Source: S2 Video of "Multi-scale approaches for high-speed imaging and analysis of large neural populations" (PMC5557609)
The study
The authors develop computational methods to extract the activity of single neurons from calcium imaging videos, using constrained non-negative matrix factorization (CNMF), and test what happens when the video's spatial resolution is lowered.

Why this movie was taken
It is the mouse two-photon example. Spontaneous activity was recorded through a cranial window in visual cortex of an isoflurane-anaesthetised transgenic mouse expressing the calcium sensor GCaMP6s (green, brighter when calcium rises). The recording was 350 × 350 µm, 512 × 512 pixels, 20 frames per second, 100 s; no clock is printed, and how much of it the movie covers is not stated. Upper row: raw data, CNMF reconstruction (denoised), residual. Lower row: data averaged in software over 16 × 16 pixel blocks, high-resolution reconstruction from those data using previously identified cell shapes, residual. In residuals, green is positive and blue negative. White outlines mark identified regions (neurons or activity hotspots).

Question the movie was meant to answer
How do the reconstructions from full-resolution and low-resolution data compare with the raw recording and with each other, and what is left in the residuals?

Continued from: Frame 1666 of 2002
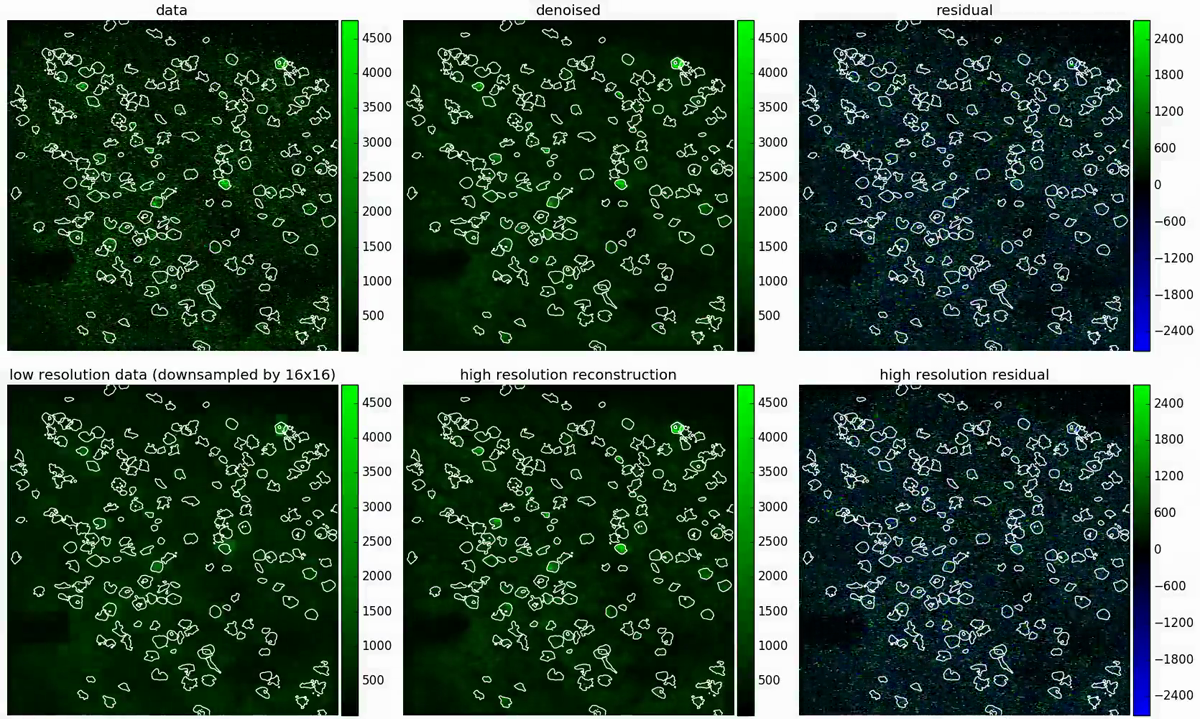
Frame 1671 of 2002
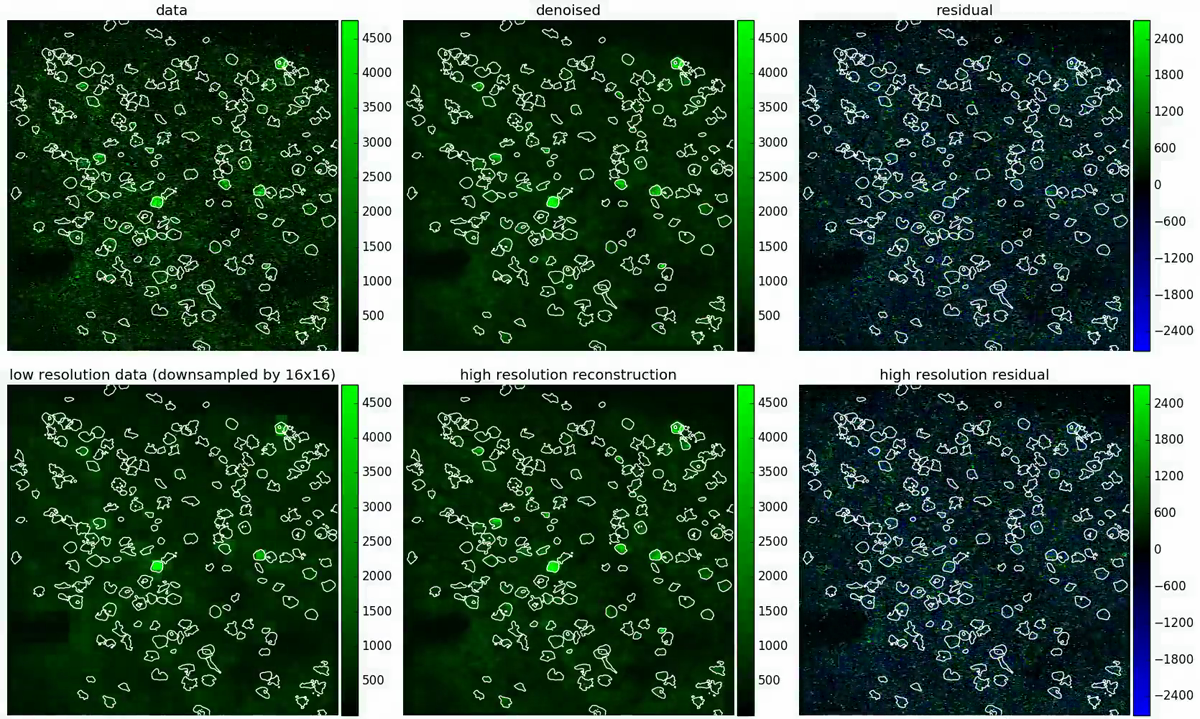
The fourth burst recruits quickly, and a different cell takes the lead within 0.25 s. A neuron that was moderately elevated at frame 1666 strengthens by frame 1668 and is near the top of the intensity scale by frame 1671, so it probably fired a tight group of spikes that loaded GCaMP6s quickly. A second neuron, about 110 µm away, rises from near baseline calcium over the same frames, and a third strengthens more gradually. The first two strong cells both remain bright; the one lying between the leader and the second neuron is only slightly past its peak. The new leader therefore overtakes them rather than replacing them.

The neuropil now climbs steeply, covering more than half of its rise within these frames, so recruitment accompanies a surge of pooled input. Shared input reaching cells with different excitability is a likely cause, though the order alone cannot exclude relay between them.

Both reconstructions follow the new leader and the late riser in their own outlines and recover the two earlier cells despite the blur. Neither residual keeps a strong cell-shaped transient, despite the steep rise.

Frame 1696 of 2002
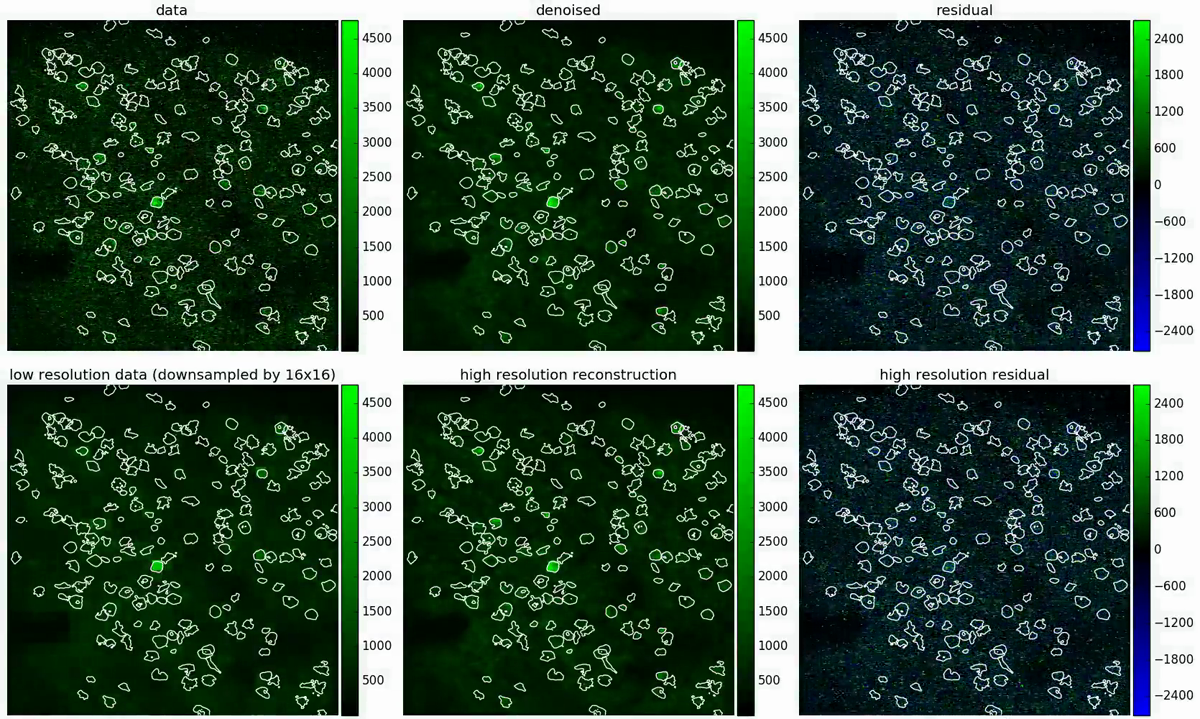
The fourth burst adds late recruits at its peak, then winds down. By frame 1679, 0.4 s on, two neurons about 215 µm apart, each some 150 to 165 µm from the leader, have risen from near baseline calcium. One of them was among the three leading cells of the first burst, so bursts share some members but not their order. The other dims steadily to about half its peak by frame 1696; the first-burst cell holds through about frame 1688 before easing, so it probably fired more spikes.

The leader stays near the top of the scale through frame 1688 and is only somewhat dimmer at frame 1696, suggesting continued spiking or slow GCaMP6s unbinding after a large calcium load. Meanwhile the two early strong cells and the previous late riser fade. The neuropil peaks with the late recruits, around frames 1677 to 1681, and has lost most of its rise by frame 1696, so shared drive is receding faster than the leader's calcium, as in the third burst.

Both reconstructions follow these rises and declines in the same outlines. A faint positive tint remains in the leader in both residuals, pointing to shape mismatch or photon noise rather than averaging.

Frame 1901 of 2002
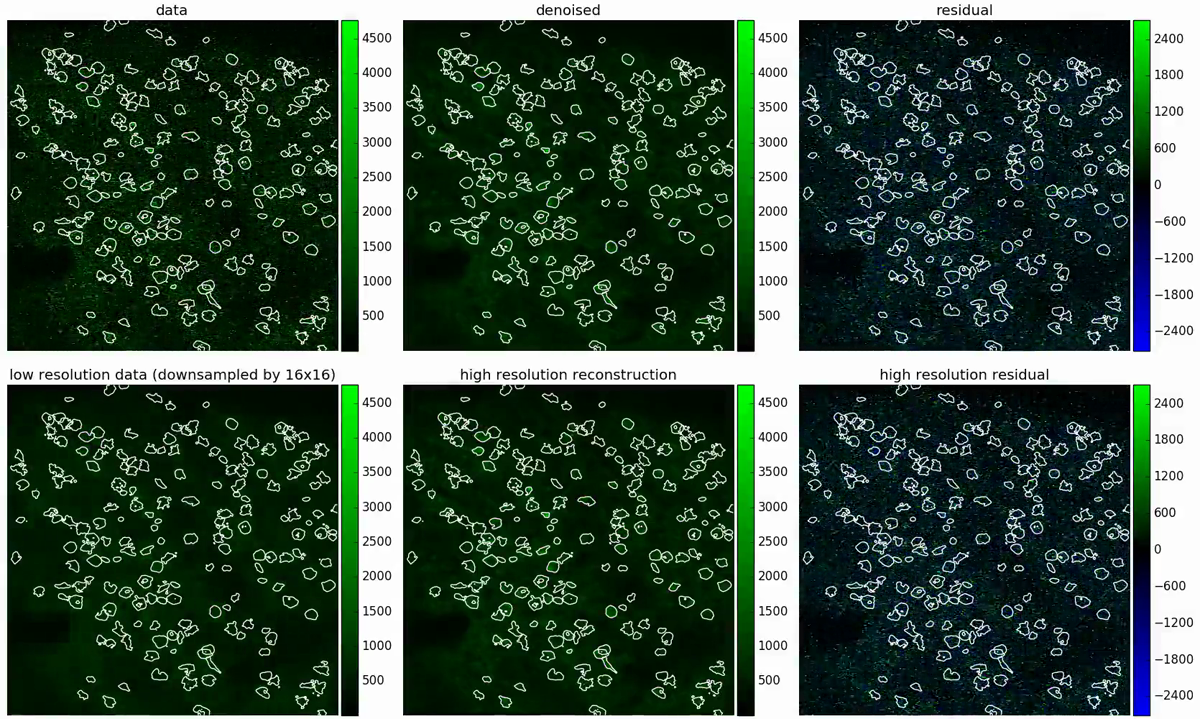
The fourth burst ends and the network returns to sparse firing, with separate neurons active before a quiet stretch. The burst's leader is weak by frame 1730, 1.7 s on, so its spiking has stopped and GCaMP6s is unbinding calcium. A neuron in a crowded group far from the probable vessel is strong at frame 1764 and only weakly elevated by frame 1799. A second, more isolated neuron about 230 µm away, the one that stood out at frame 1553, is near the top of the scale at frame 1833 and weak by frame 1867. Two further outlines flash near frame 1849 as it fades. The neuropil shows only small swells, well below burst level, so weak local input or independent firing is likelier than a shared burst.

Near frame 1825 both residuals hold a branching, positive figure some 40 µm long outside the outlines, also faintly visible in the raw data. It is probably a stretch of active dendrite that was never identified; its shape argues for a real process rather than noise, and its presence in both rows rules out averaging as the cause.

Both reconstructions return each strong transient to its own outline despite the block halos. By frame 1901, with most cells near baseline, dim outlines scatter in both directions between the two versions, with no overall excess in the low-resolution one.

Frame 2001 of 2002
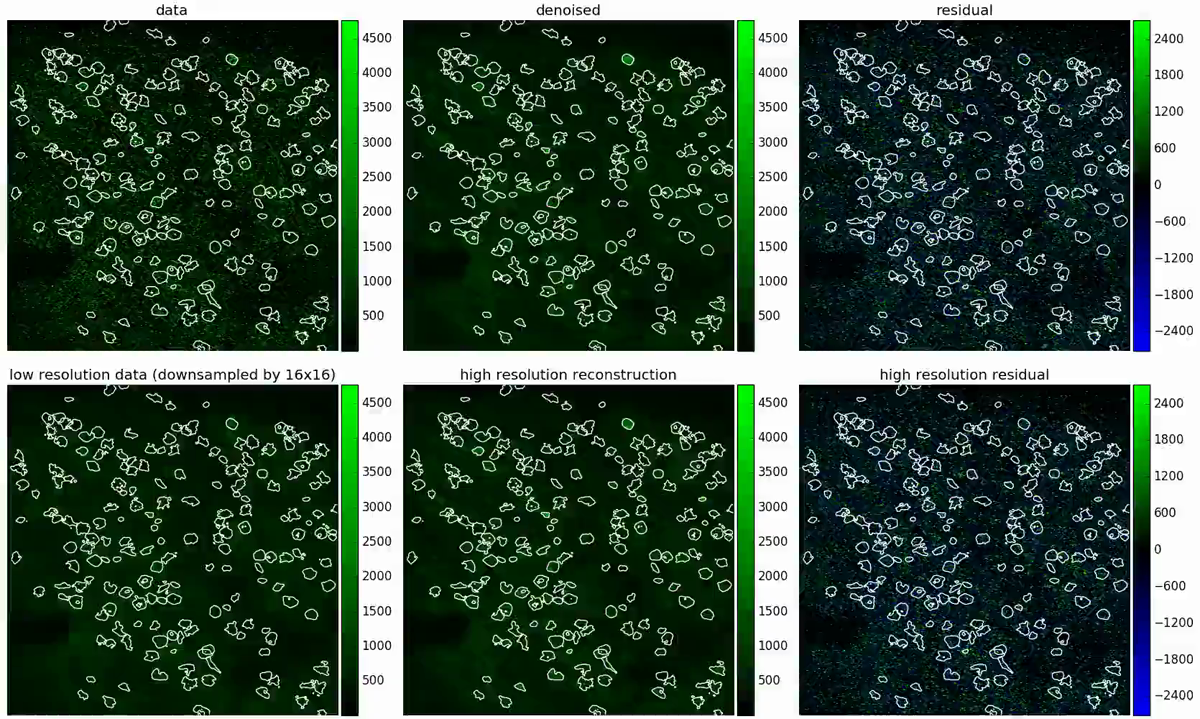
The recording ends in the sparse regime, with firing in two close neighbours and then in one distant cell. A neuron at baseline calcium at frame 1918 is strong by frame 1934. Another, about 25 µm away and only faintly elevated then, is strong by frame 1951 as the first dims; it fades more slowly over the next 1.65 s. Such close cells may share local input or one may help drive the other, but a single sequence cannot show which, and independent firing remains possible. By frame 1984 an isolated neuron about 280 µm away brightens, and it is still elevated at frame 2001, with GCaMP6s unbinding slowly. It is the repeating cell seen near frames 596, 908 and 1116. No broad neuropil rise suggests another burst.

Averaging merges signal into halos, yet known cell shapes keep even the adjacent pair distinct. At the end both reconstructions agree on the active cell and leave no strong cell-shaped residual, while dim outlines scatter about equally to brighter and dimmer values in the low-resolution version. Strong transients thus survive averaging better than weak differences between dim cells.

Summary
Cortical neurons admit calcium when they spike; GCaMP6s binds it and brightens, then fades over about a second once firing stops. Under isoflurane this network was mostly sparse, with single cells or small groups active at different times, interrupted by four large multi-neuron bursts. Times assume 20 movie frames per second.

Three neurons rose together at about 1.5 to 1.8 s. A second burst, with different leaders, began near 13.7 s and opened a long active period: staggered recruits followed at 16 to 18 s, and the neuropil did not return to rest until about 23 s. A third burst ran from about 68 to 72 s and a fourth, with a weak forerunner at 82 s, from about 83 to 86 s. The neuropil brightened across the whole field in each. Smaller neuropil rises, about a third to two fifths as large, came with few cells near 37, 50, 55, 59 and 80 s. Neuropil brightness closely tracked the number of active outlines, so shared synaptic input of varying strength is likely. In other work the neuropil signal follows the local field potential under anaesthesia (PMC9950142). Each burst recruited only some cells, and the lead often passed between them.

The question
The movie answers this clearly for strong transients and partly for weak or small ones. Block averaging spread active cells into halos, but known cell shapes returned their signals to the right outlines (frames 36, 1116, 1666 and 2001). Displayed traces from the two reconstructions correlated at about 0.99 (median) in the strongest cells, and their large transients mostly agreed within about 5%, although the display clips the brightest. In weakly active outlines the correlation fell to about 0.75. Dim outlines scattered both ways without a consistent excess, while transients in the smallest hotspots were often about a quarter weaker in the low-resolution version (frame 1251).

Both residuals were mostly speckle, with faint tints in some active cells (frames 1, 396 and 1696). The clearest leftovers lay outside the outlines and appeared in both rows: neuropil patches (frames 736, 1377 and 1389), an unidentified patch (frame 1537) and a branching figure (frame 1825). These come from what the cell shapes and background leave out, and averaging did not cause them. Small errors need the original traces, since the video is compressed, and finding cells from averaged data alone was not tested.

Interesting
1. Bursts recruit selectively and change leaders, sometimes after one cell fires before the neuropil rises (frames 277 and 1357). Some cells return: a leader of the first burst was a late recruit of the fourth (frames 36 and 1679). Other work under isoflurane also found a mix of new and recalled neurons across bursts (PMC13333928). Input timing, excitability or local relay could produce this. I am fairly sure of the handovers, but not of their cause. Faster imaging with spike inference, over many bursts, would test for repeatable order; single-cell optogenetic stimulation would test relay.

2. Two cells fire again and again. The isolated cell of frame 1116 was active near 29, 45, 55 and 99 s, always outside the large bursts. Another, strong at frame 779, was active near 17, 38, 42, 48 and 82 s, both inside and outside them. They may be unusually excitable or receive private input. The recurrence is clear; the explanation is a guess. Longer recordings and targeted patch clamp could test it.

3. Activity outside the outlines remains in both residuals. The strands radiating from a bright neuron at frame 41 and the branching figure at frame 1825 suggest dendrites; the broader patches could be local neuropil. I am fairly sure they are real transient signals, less sure of their source, since out-of-focus cells could contribute. Sparse labelling, or sensors targeted to axons or dendrites, would identify it.

